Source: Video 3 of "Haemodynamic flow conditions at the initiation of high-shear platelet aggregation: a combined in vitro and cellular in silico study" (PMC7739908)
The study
The authors perfuse porcine whole blood or platelet-rich plasma through microfluidic channels with a narrowing (stenosis), and compare what they see with cell-based and continuum flow simulations, to study the role of high shear in platelet aggregation.

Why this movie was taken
It is the example of heparinized pig platelet-rich plasma (red blood cells removed by sedimentation) in van Rooij's chamber, labelled "New chip". The channel is coated with collagen type I and driven by a constant pressure head (Q = 2.4 × 10⁻⁹ m³/s). It is a single bright-field view from above, 5× objective, with no fluorescent label; in platelet-rich plasma, more platelets means darker pixels. Vertical dashed lines mark the edges of the 50% stenosis, about 150 µm long; the channel is 480 µm wide. Flow is probably left to right, as stated for the paper's intensity plots. Images were acquired twice a second; playback is 10 times real speed. No clock or scale bar.

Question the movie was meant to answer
Where in the channel, and in what form, do platelets accumulate over time, if at all?

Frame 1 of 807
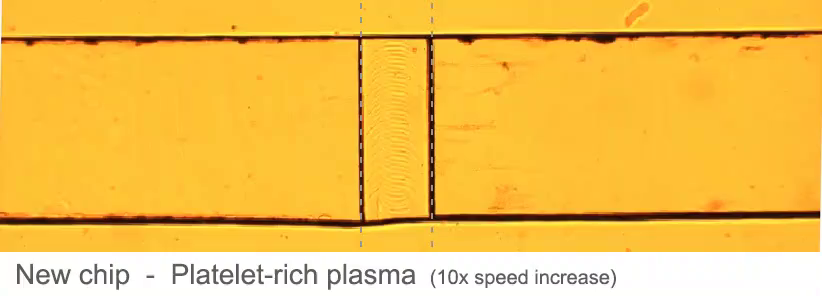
Pig platelets, in plasma with most red cells removed, are to be driven over a collagen I surface and squeezed through a short constriction, but few may have arrived yet. The fluid in the channel passes as much light as the plain chip beside it, and the companion whole-blood run in this chip also starts with clear fluid before blood enters. The side walls stay almost parallel through the throat, so the narrowing is in depth, which speeds up the plasma and raises shear at the wall, to roughly 7,000–13,000 per second for plasma at similar flows in this chip design (PMC7596481). In other work at such shear, von Willebrand factor binds collagen, stretches, and catches passing platelets through GPIb. Slower bonds through the collagen receptors and activated αIIbβ3 then hold them and link further platelets into aggregates. Heparin suppresses thrombin, so any growth should depend mainly on platelet adhesion rather than fibrin clotting. Without red cells pushing platelets toward the walls, delivery to the surface should also be weaker than in whole blood.

No platelet mass blocks the channel at this starting point, and the throat shows only a regular ripple, probably texture of the chip surface. Just beyond the constriction, on the presumed outlet side, faint dark streaks run along the flow with a few denser patches. These may be early platelet deposits, but collagen or surface marks would look similar; only growth or movement can tell them apart.

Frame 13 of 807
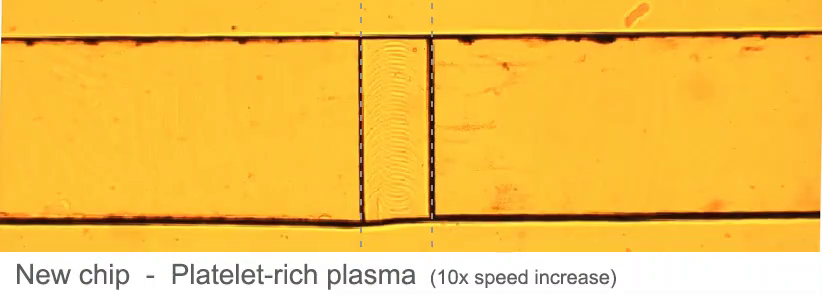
Platelets add no visible mass to the collagen over these few seconds (about five, allowing for repeated frames in the file). The streaks and patches beyond the outlet, and the spot along the downstream side wall, keep their place, outline and darkness, and the throat and upstream floor stay as clear as before. These marks are therefore fixed to a surface rather than carried in the fluid, but holding still without growing does not show they are platelets. Similar specks lie outside the channel, where nothing flows, so at least some of the texture belongs to the chip.

The fluid itself stays as clear as at the start, so there is no sign yet of a dense platelet suspension passing. If some platelets are present, single ones only about 2 µm across could be tethering briefly through GPIb or settling as a thin layer without darkening the image at this magnification. What can be excluded is rapid build-up of a thick aggregate.

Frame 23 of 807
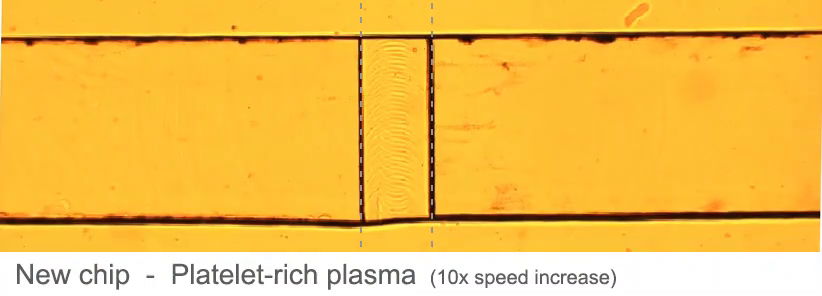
Platelet-rich plasma is probably beginning to arrive now, about nine seconds into the movie. In the last two seconds of this interval the fluid upstream, in the throat and downstream darkens together by about one per cent, while the chip outside the channel stays unchanged. A change confined to the fluid points to suspended cells entering rather than to the lamp or camera. It appears along the whole field almost at once, as expected at the stated flow, where fluid moves at tens of millimetres per second (assuming a channel roughly 100 µm deep) and crosses the view in well under a second.

Platelets build no visible deposit yet: the streaks and patches past the outlet keep their outline, and the throat floor stays clear. The absence of growth so far therefore says little about how well platelets stick, because until now few may have been there to stick. In other work, aggregates in this kind of flow also pass through a lag while von Willebrand factor coats the collagen and binds the first platelets (PMC7596481).

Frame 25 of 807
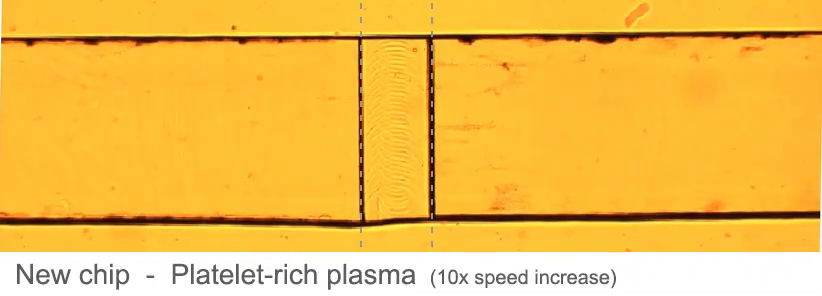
The plasma goes on filling with suspended cells, probably platelets, over this interval of just under a second. The fluid upstream, in the throat and downstream darkens by a further half to one per cent, well above the flicker of the opening seconds, while the chip outside stays constant. The drop inside the throat is about half that upstream, as a shallower column of the same suspension would give. This is a rising platelet supply in the stream, not a layer growing on the floor: the small specks downstream and the patch against the side wall stay in place without growing, and the throat floor is still clear.

So short a step also says which platelets this movie can reveal. Plasma crosses the throat in a few milliseconds if it is tens of micrometres deep (my assumption), so a platelet in free flow passes between acquisitions and adds only to the even background. Only platelets that stop on collagen and gather others would leave a fixed mark that darkens from frame to frame, and no such mark has appeared yet.

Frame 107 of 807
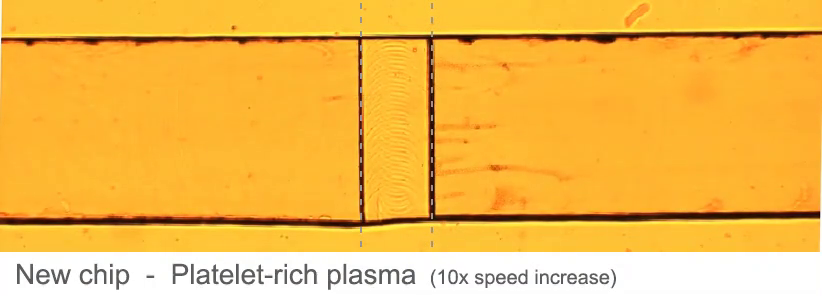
Platelets now fill the plasma and build visible deposits just beyond the outlet, over roughly 33 seconds. The plasma keeps darkening for about the first 15 seconds and then levels off, having lost about six per cent of its light upstream but only three in the throat. That ratio fits one suspension seen through half the depth, supporting a 50% narrowing in depth. Deposits follow quickly. A small patch just before the inlet darkens within a few seconds, then changes little. About ten seconds after the plasma began to darken, short streaks at the outlet edge darken and lengthen along the flow. Then, near one side, a dense spot gains a thin, gently curved tail, first faint and then distinct. The throat floor shows no deposit of its own. Growth makes platelets a better explanation than fixed texture for these streaks, though most start on marks already present.

The location suggests that high shear in the throat stretches von Willebrand factor and primes platelets, which then hold on where the plasma slows. Thin strands aligned with the flow would fit platelets caught along von Willebrand factor fibres, with each cluster recruiting more through αIIbβ3. That mechanism is a guess: aggregates formed elsewhere and snagged here could look similar. The deposits remain sparse and far from occluding.

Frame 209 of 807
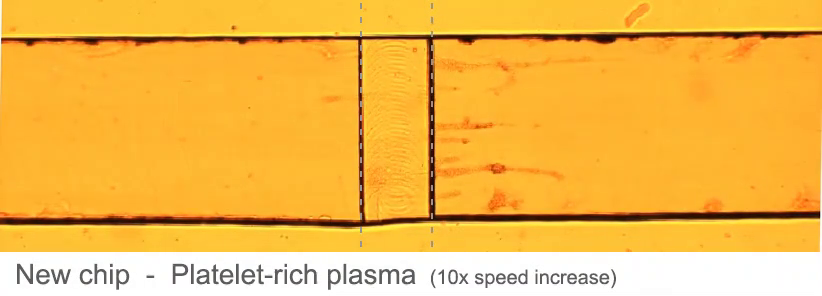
Platelets keep adding to sites they already hold, over about 40 seconds. The dense cluster on the curved strand darkens and broadens, mostly in the later part of the interval. The streaks at the outlet turn grainier, the central one gains a thin, broken extension downstream, and deposits beside both side walls darken. Adherent platelets are probably activating and releasing ADP and thromboxane, so αIIbβ3 captures more platelets from the plasma. Growth at established anchors fits this better than random settling.

The curved strand's fine tip has meanwhile drawn back slightly and become blunter. Drag may have torn off weakly held platelets, or the strand may have contracted or bent; its loss cannot be traced.

The throat is no longer entirely clear, since a faint mottled patch appears on its floor near one side in the second half, possibly a first thin deposit. Upstream accumulation remains slight, and most of the downstream floor is still bare.

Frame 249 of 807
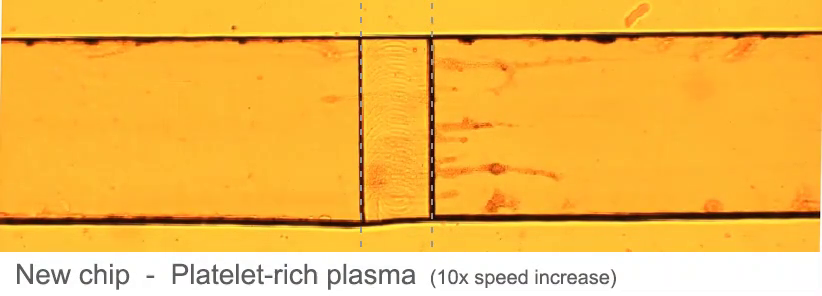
Platelets are now accumulating fastest in the throat, while those beyond the outlet mostly consolidate deposits they already hold, over about 16 seconds. The mottled patch near one side becomes clearly distinct and spreads toward mid-channel, from roughly an eighth to over a quarter of the throat floor. It gains more darkness than all the deposits just past the outlet together, so high shear has not kept platelets from sticking; it probably delayed them until enough von Willebrand factor and first platelets were in place.

Beyond the outlet, the cluster on the curved strand becomes slightly darker and more compact, the strand beyond it thickens and turns grainier, and the short streaks fill in modestly. The strand keeps its length and blunt tip, so its earlier retreat has not continued. New platelets are probably binding through αIIbβ3 along its flanks; contraction of activated platelets could also make the cluster look denser. Attachment at downstream ends is less secure: the isolated speck beyond the central streak disappears early. Drag probably carried it off, though its departure is not seen. Most of the downstream floor stays bare.

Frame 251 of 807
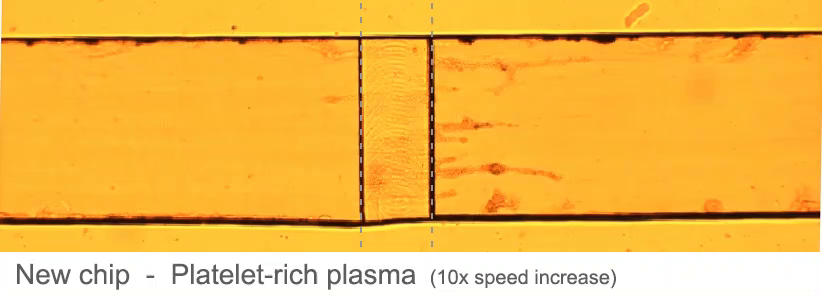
The platelets add or lose no visible mass over this interval, just under one second. The cluster on the curved strand, the strand's blunt end, the central streak and the deposit beside the side wall all keep their outline and grain, and the patch in the throat is essentially unchanged. Very faint lines along the flow sharpen everywhere at once, as a refresh of the video coding would produce, so they cannot be taken as new strands or as passing aggregates.

Holding still is informative here because plasma keeps dragging on these deposits. Their attachments, probably many αIIbβ3 and collagen-receptor bonds shared among neighbouring platelets, carry that load even along the slender strand, which neither sways nor sheds visible pieces. Growth so far has shown up over tens of seconds, so any platelets captured in this one second are probably too few to darken the image; this does not mean that recruitment has stopped.

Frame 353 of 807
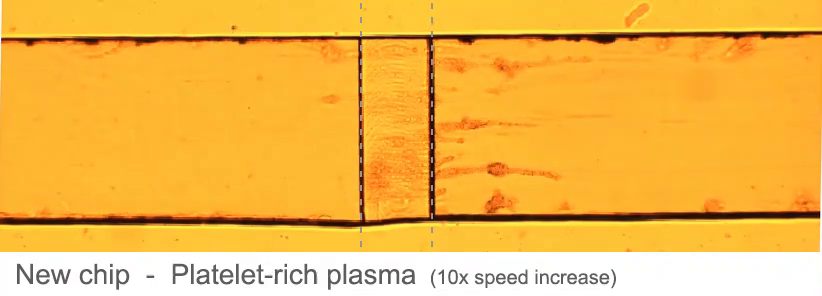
Platelets are now spreading a deposit across the throat itself, over about 40 seconds. The mottled patch darkens steadily and widens from one side toward mid-channel, so the layer now covers more than half of the throat floor. It gains about twice the darkness that the deposits just past the outlet gain, reversing the early pattern in which growth was mainly beyond the outlet. Its thin, spread form suggests that many platelets are being caught separately, probably on von Willebrand factor bound to collagen, where strong drag favours low, broad attachment over tall clusters.

Beyond the outlet, platelets mainly thicken existing anchors: the cluster on the curved strand becomes denser and the cluster nearer the opposite wall enlarges. The strand's length barely changes. Remodelling continues too, as a faint curved branch below that opposite cluster fades and breaks up, and short fingers at the outlet edge tilt. Detachment, contraction or altered local flow could explain this.

Just upstream, the small patch becomes more compact and distinct, so adhesion is not confined to the outlet. The deposits still leave most of the channel floor outside the throat bare.

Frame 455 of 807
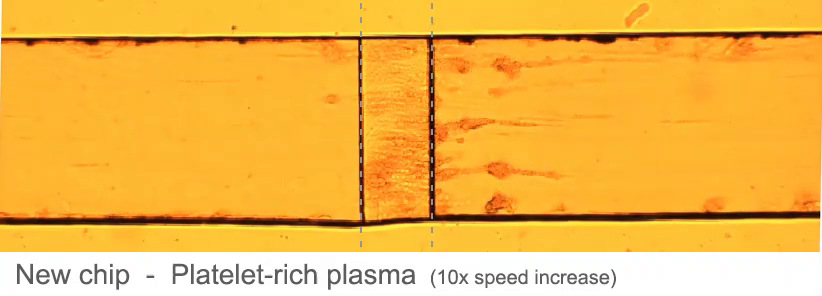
The platelets are extending their layer across the throat, over about 40 seconds. The patch becomes denser and reaches farther toward mid-channel and the outlet edge, so that about three quarters of the throat floor is now covered, while the opposite side stays thinner. Platelets probably keep tethering to von Willebrand factor on collagen and to neighbours already attached, and the high-shear region now holds more deposit than the floor just beyond it.

At the outlet, the base of the central streak thickens into a broader mass and the streak bends, suggesting that platelets are recruited at its root while drag, contraction or diverted plasma reshapes it. The cluster on the curved strand instead stops densifying: it grows paler and tapers downstream. Some platelets may have been lost, or the cluster stretched by drag.

Upstream, a faint flow-aligned line appears later and holds its place, so it is probably a sparse attached strand rather than passing material. Plasma still has wide bare floor around the deposits outside the throat.

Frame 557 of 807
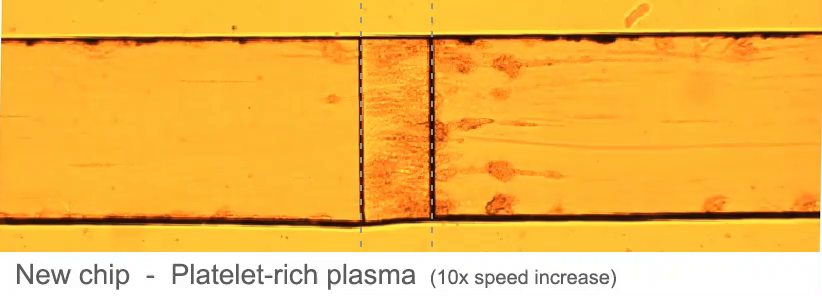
The platelets now cover nearly all of the throat, over about 40 seconds. The layer darkens gradually and fills in toward the side that had lagged, though it remains uneven. Platelets probably keep tethering to von Willebrand factor on collagen and then recruit neighbours, so the high-shear floor has become a major site of accumulation.

At the outlet edge, the mass beside the central streak rounds into a dense lump while the streak itself stays slender. Capture from the throat, contraction, or both could compact it. Nearby fingers fade and the cluster on the curved strand stays pale but rounder, so growth at the edge is selective.

A long, fine line along the flow appears downstream midway through and persists with slight shifts. It may be a platelet–von Willebrand factor string trailing from the outlet, or a stream of altered plasma; its anchor is unclear. The channel outside the throat stays largely open.

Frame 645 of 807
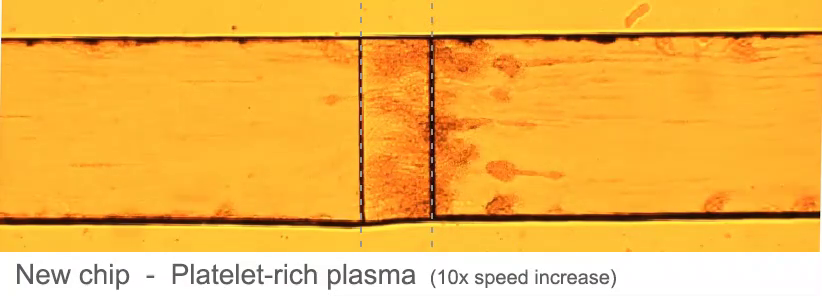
The platelets shift from slowly thickening the throat layer to rapidly spreading past the outlet, over about 35 seconds. The throat darkens further but unevenly, leaving paler lanes where plasma probably still runs faster. The lump at the outlet edge grows steadily and comes to straddle the edge. Then, in roughly the last three to four seconds, a broad, grainy lobe appears beside it and extends downstream, while deposits toward both side walls also widen.

Rapid recruitment through ADP, thromboxane and αIIbβ3 could explain this, helped by slower plasma just behind the step. So abrupt an appearance fits equally well with drag pushing loosely bound aggregate out of the throat into that shelter. Material is certainly moving: as the lobe forms, a blurred dark smear is caught once in the downstream plasma, nearer the other side, and faint smears also pass upstream. Clumps are therefore both arriving with the plasma and leaving, though none can be traced from the layer. The older cluster and its strand barely change, so growth favours the outlet edge.

The long downstream line fades, returns and disappears again, so it was more likely a shifting plasma stream than an anchored string.

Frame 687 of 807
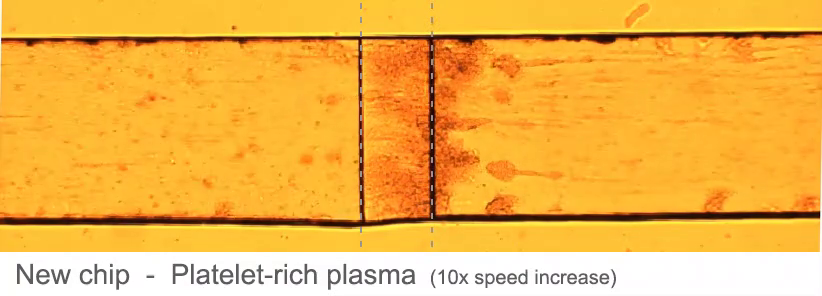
The platelets are closing most of the remaining gaps in the throat, and plasma flow is probably failing as a result, over about 17 seconds. The layer darkens most toward the outlet edge and along one side, until it covers nearly all of the throat, although a paler lane still enters from the inlet near mid-channel. At the outlet, the new lobe darkens early into a compact, tapered mass and then holds its shape, as contraction or further αIIbβ3 bonding could produce, while deposits along the edge merge.

The telling change is upstream. Blurred smudges come and go in the plasma, become more numerous and shorter late, and by the end many discrete, rounded specks dot it. Suspended clumps would blur at full speed and sharpen as flow slows, and a constant pressure head cannot hold flow steady against rising resistance. Far fewer specks appear downstream, so the throat may also be filtering them. A late arrival of preformed clumps, or of leftover red cells, could contribute. The wide bare floor noted earlier therefore does not mean the shallow throat is still open.

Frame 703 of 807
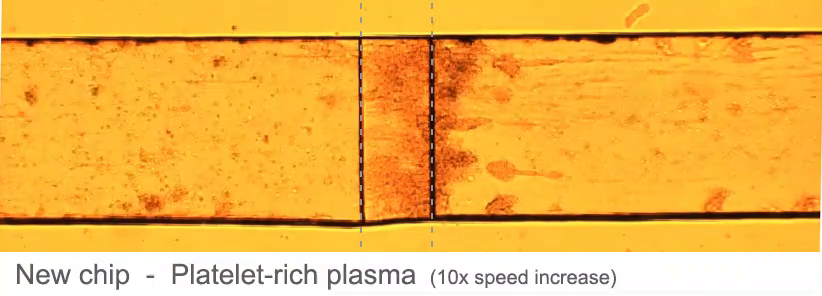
The plasma has slowed enough for its clumps to be followed, over these six seconds or so, supporting the idea that the throat's platelet layer is choking the constant-pressure flow. Upstream specks blur briefly, then stay sharp. In the last two to three seconds clumps near mid-channel move toward the throat at roughly 250–340 µm/s and those nearer one side wall at about 150–220 µm/s, around a hundredfold below the tens of millimetres per second implied by the stated flow. The direction confirms the assumed inlet. One large clump close to the opposite wall drops from roughly 70 to 40 µm/s and stops while the others go on, so it has probably settled or stuck.

The platelet layer is still thickening, chiefly along one side: the throat darkens there, and late on a dense patch appears in the adjoining lobe just past the outlet and stays. A clump may have passed through and lodged, or aggregate may have shifted downstream; no passage is clearly traced. Paler lanes persist, and sharper specks dot the downstream plasma by the end, so the throat is not sealed and some clumps or cells still get through. They may be platelet aggregates or leftover red cells.

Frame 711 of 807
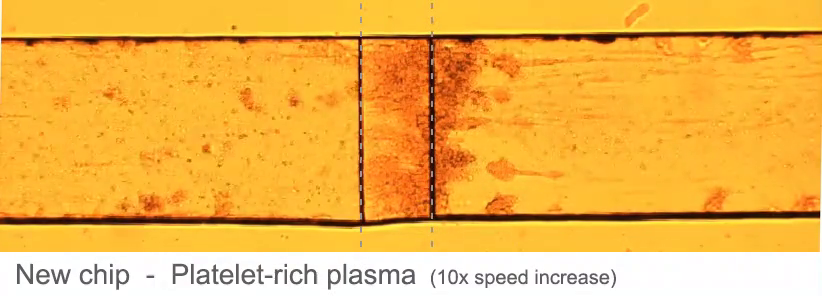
Plasma is still moving through the constriction, carrying preformed clumps toward it, so the throat's platelet layer has throttled the flow without sealing it. Over about three seconds, two large upstream clumps travel together toward the throat, slowing from roughly 200 to 140 µm/s. One, some 60 µm long and grainy, tilts as it travels but holds together, which favours bonded platelets, probably linked by αIIbβ3, over loosely gathered red cells. Plasma in this lab's protocol is filtered through 30 µm paper at the reservoir (PMC7596481), so a clump this long probably formed or grew after that. A third clump nearer the side wall reaches the inlet and is no longer distinct by the end; it may have entered the throat, but its passage cannot be followed.

The clump beside the upstream side wall stays put while these pass, so its earlier stop reflects adhesion or settling.

Past the outlet, the lobe near one wall spreads farther downstream as a new grainy patch appears early and then holds, while the opposite lump does not change measurably. Platelets arriving slowly through the remaining gaps, or aggregate pushed out of the throat, could supply it.

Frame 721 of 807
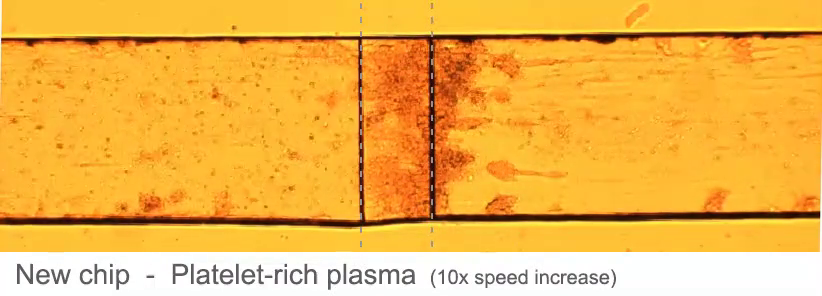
Plasma flow collapses and a platelet clump lodges in the throat, over about four seconds. Suspended clumps and specks upstream slow together from roughly 140 to about 35 µm/s, most of it in the first two seconds, and do not recover. Specks beyond the outlet then drift at nearly the same speed, so the whole stream has slowed rather than individual particles sticking. The narrowing or blocking of a last fast lane through the platelet layer is the likely reason.

The smaller leading clump overlaps the fixed patch before the inlet and is then lost, probably into the throat, just as the slowing sets in. The long grainy clump is still short of the inlet at that point, so it cannot have started the collapse. It reaches the inlet edge intact, crosses it and stops just inside, leaving a dark, grainy patch that stays. Its platelets probably bond to the layer through αIIbβ3, or it is simply too large for the gaps. A pale area beside it remains uncovered.

The outlet deposits and curved strand change little, so growth has moved to the throat's upstream edge, where the plasma now delivers clumps.

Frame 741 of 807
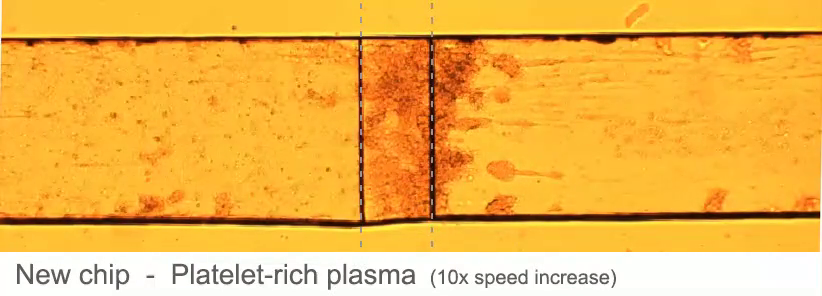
The choked throat now works as a porous plug that lets plasma creep through while holding platelets back, over about eight seconds. Upstream clumps and specks drift steadily, easing from about 34 to 27 µm/s near mid-channel and to about 20 µm/s toward the sides. Beyond the outlet a cloud of specks moves away at a similar speed, and the plasma that follows it out of the throat is visibly clearer. Plasma upstream keeps its platelets, so the throat is probably capturing or straining them; settling alone should have cleared both sides.

What is held back collects at the upstream edge. A grainy clump near mid-channel reaches the inlet and the floor just inside it darkens where it arrives, while the layer nearer one side also thickens. Platelets arriving so slowly have time to bond through αIIbβ3, or are trapped by size.

A rounded pale area near the inlet stands out more, but it keeps its brightness while its surroundings darken, so it is probably a remaining lane that deposits have outlined. A second clump ends up against the fixed inlet patch, though whether they bond is unclear. The outlet deposits and curved strand barely change.

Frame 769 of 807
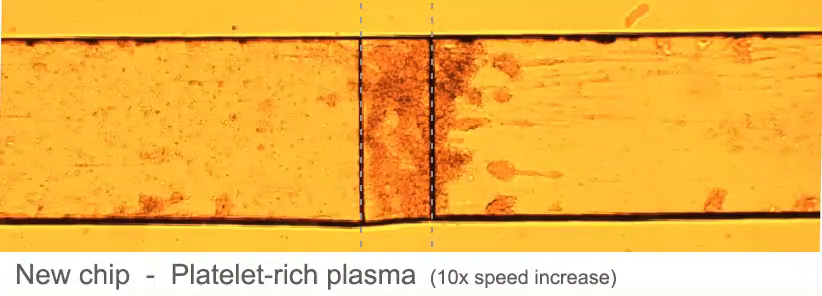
The throat's plug strains platelets out of the creeping plasma, over about 11 seconds. Plasma now drifts at roughly 20–25 µm/s, easing gradually. Beyond the outlet the last band of specks recedes downstream at that pace, and the plasma behind it has lost most of its suspended cells; upstream the specks remain and the fluid is as dark as before. This contrast makes filtering by the throat a better explanation than depletion or settling, which should clear both sides.

Platelets build up where the plasma enters. A dark rim thickens along the throat's inlet edge, spreading from mid-channel toward one wall, while the outlet half no longer darkens. The clump that had reached the fixed inlet patch overlaps it, draws out toward the throat and ends as a small aggregate on the inlet edge just ahead, where it stays. The patch is left much as before, so any bonding between them was too weak to hold; the step or αIIbβ3 bonds with the throat's platelets could hold the clump now.

Within the throat, the pale gap persists between darker borders, probably a remaining channel. The outlet deposits and curved strand stay firmly anchored.

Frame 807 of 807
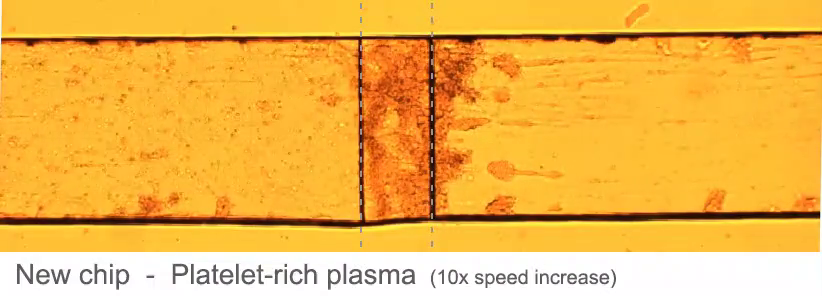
The throat's platelets go on piling up at the upstream edge of the plug, while the rest of the layer thins or pales slightly, over about 15 seconds. A dark rim now runs along most of the inlet edge, and haze gathers on the floor just before it. The rounded gap persists, and behind the rim a paler wedge becomes a little clearer, fanning toward the outlet. Contraction of activated platelets, pulling through αIIbβ3, could open such spaces, as could leaking plasma wearing weakly bound material away; clearer plasma within the layer would also lighten it. Contraction reported in this chip, 4–8 µm per minute after occlusion (PMC7596481), would move an edge only one or two micrometres in this time. No departing piece is seen.

Plasma still creeps in at a steady 15–20 µm/s with its specks, so flow has neither recovered nor stopped. Beyond the outlet nearly all specks have gone, and the plasma is almost as clear as the fluid at the start, so the plug is probably straining out most platelets.

The movie ends with platelets concentrated in the throat and at the outlet edge, as a broad, uneven, porous layer with anchored lobes and strands. Elsewhere deposits remain scattered, so collagen alone was not enough under these conditions. The location favours shear-dependent capture, but von Willebrand factor's role is inferred.

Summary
Heparinized pig plasma, driven by a constant pressure head, carries platelets over collagen and through a short, high-shear throat. Platelets probably tether there through von Willebrand factor and GPIb, then hold and recruit neighbours through αIIbβ3; none of these molecules is seen. Times allow for about one frame in five being a repeat (0.4 s per frame).

The channel starts with clear fluid. From about 7 to 24 s (frames 19–60) the fluid darkens as platelet-rich plasma arrives, half as much in the throat as upstream, as a halved depth predicts. A small inlet patch and then streaks past the outlet darken within about 5–12 s of that arrival and are distinct by 42 s (frame 107). A faint patch appears in the throat by about 60–83 s (frames 150–209) and spreads to cover over half of it by 141 s (frame 353) and nearly all by 222 s (frame 557). Around 254–258 s (frames 637–645) a grainy lobe expands past the outlet edge. By 274 s (frame 687) clumps become resolvable upstream; their speed falls to about 200 µm/s by 282 s and 35 µm/s by 286 s (frames 705–717), then eases to 15–20 µm/s. From then on the plasma leaving the throat is clear, while platelets pile up at the inlet edge until the end at about 322 s.

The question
Platelets do accumulate, first as thin, flow-aligned streaks and small clusters just beyond the outlet (frames 49–209), then mainly as a broad, uneven layer in the throat (frames 209–687). Late on, they also form dense lobes attached to the outlet edge (frames 637–711) and a rim along the throat's inlet (frames 719–807). Upstream and farther downstream, deposits stay sparse, apart from some near the side walls and late suspended clumps.

The movie answers where and in what form clearly in plan view, but the question only partly overall. Deposit height and total flow are not measured; particle drift shows severe slowing, not complete occlusion. Darkness cannot separate platelets from leftover red cells. As a single run, it cannot show that shear causes the pattern.

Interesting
1. Platelets build visibly past the outlet some 40 s before the throat, although the throat then overtakes. Platelets primed by high shear may hold more easily in slower plasma behind the step, or fixed marks already present there may have seeded them. The order is fairly certain, the cause is not. Reversing flow, blocking GPIb–von Willebrand factor binding and mapping collagen before perfusion would separate these.

2. The plug strains the plasma (frames 717–807): fluid leaving the throat becomes almost as clear as the starting fluid, behind a band of specks that recedes at about 27 µm/s, while upstream plasma stays cell-rich. Confidence is high for the clearing, moderate for capture or size filtering as its cause. Counting platelets in the outflow, and perfusing inert platelet-sized beads with and without αIIbβ3 blockade, would separate adhesion from sieving.

3. Flow collapses about fourfold in roughly two seconds (frames 711–717) and does not recover, before the largest clump reaches the inlet; the clump then lodges just inside. A last open lane probably narrowed or was blocked by an earlier clump. I am confident of the collapse and the lodging, less so of the trigger. Faster imaging with tracer beads and a stricter inline filter close to the chip would test it.

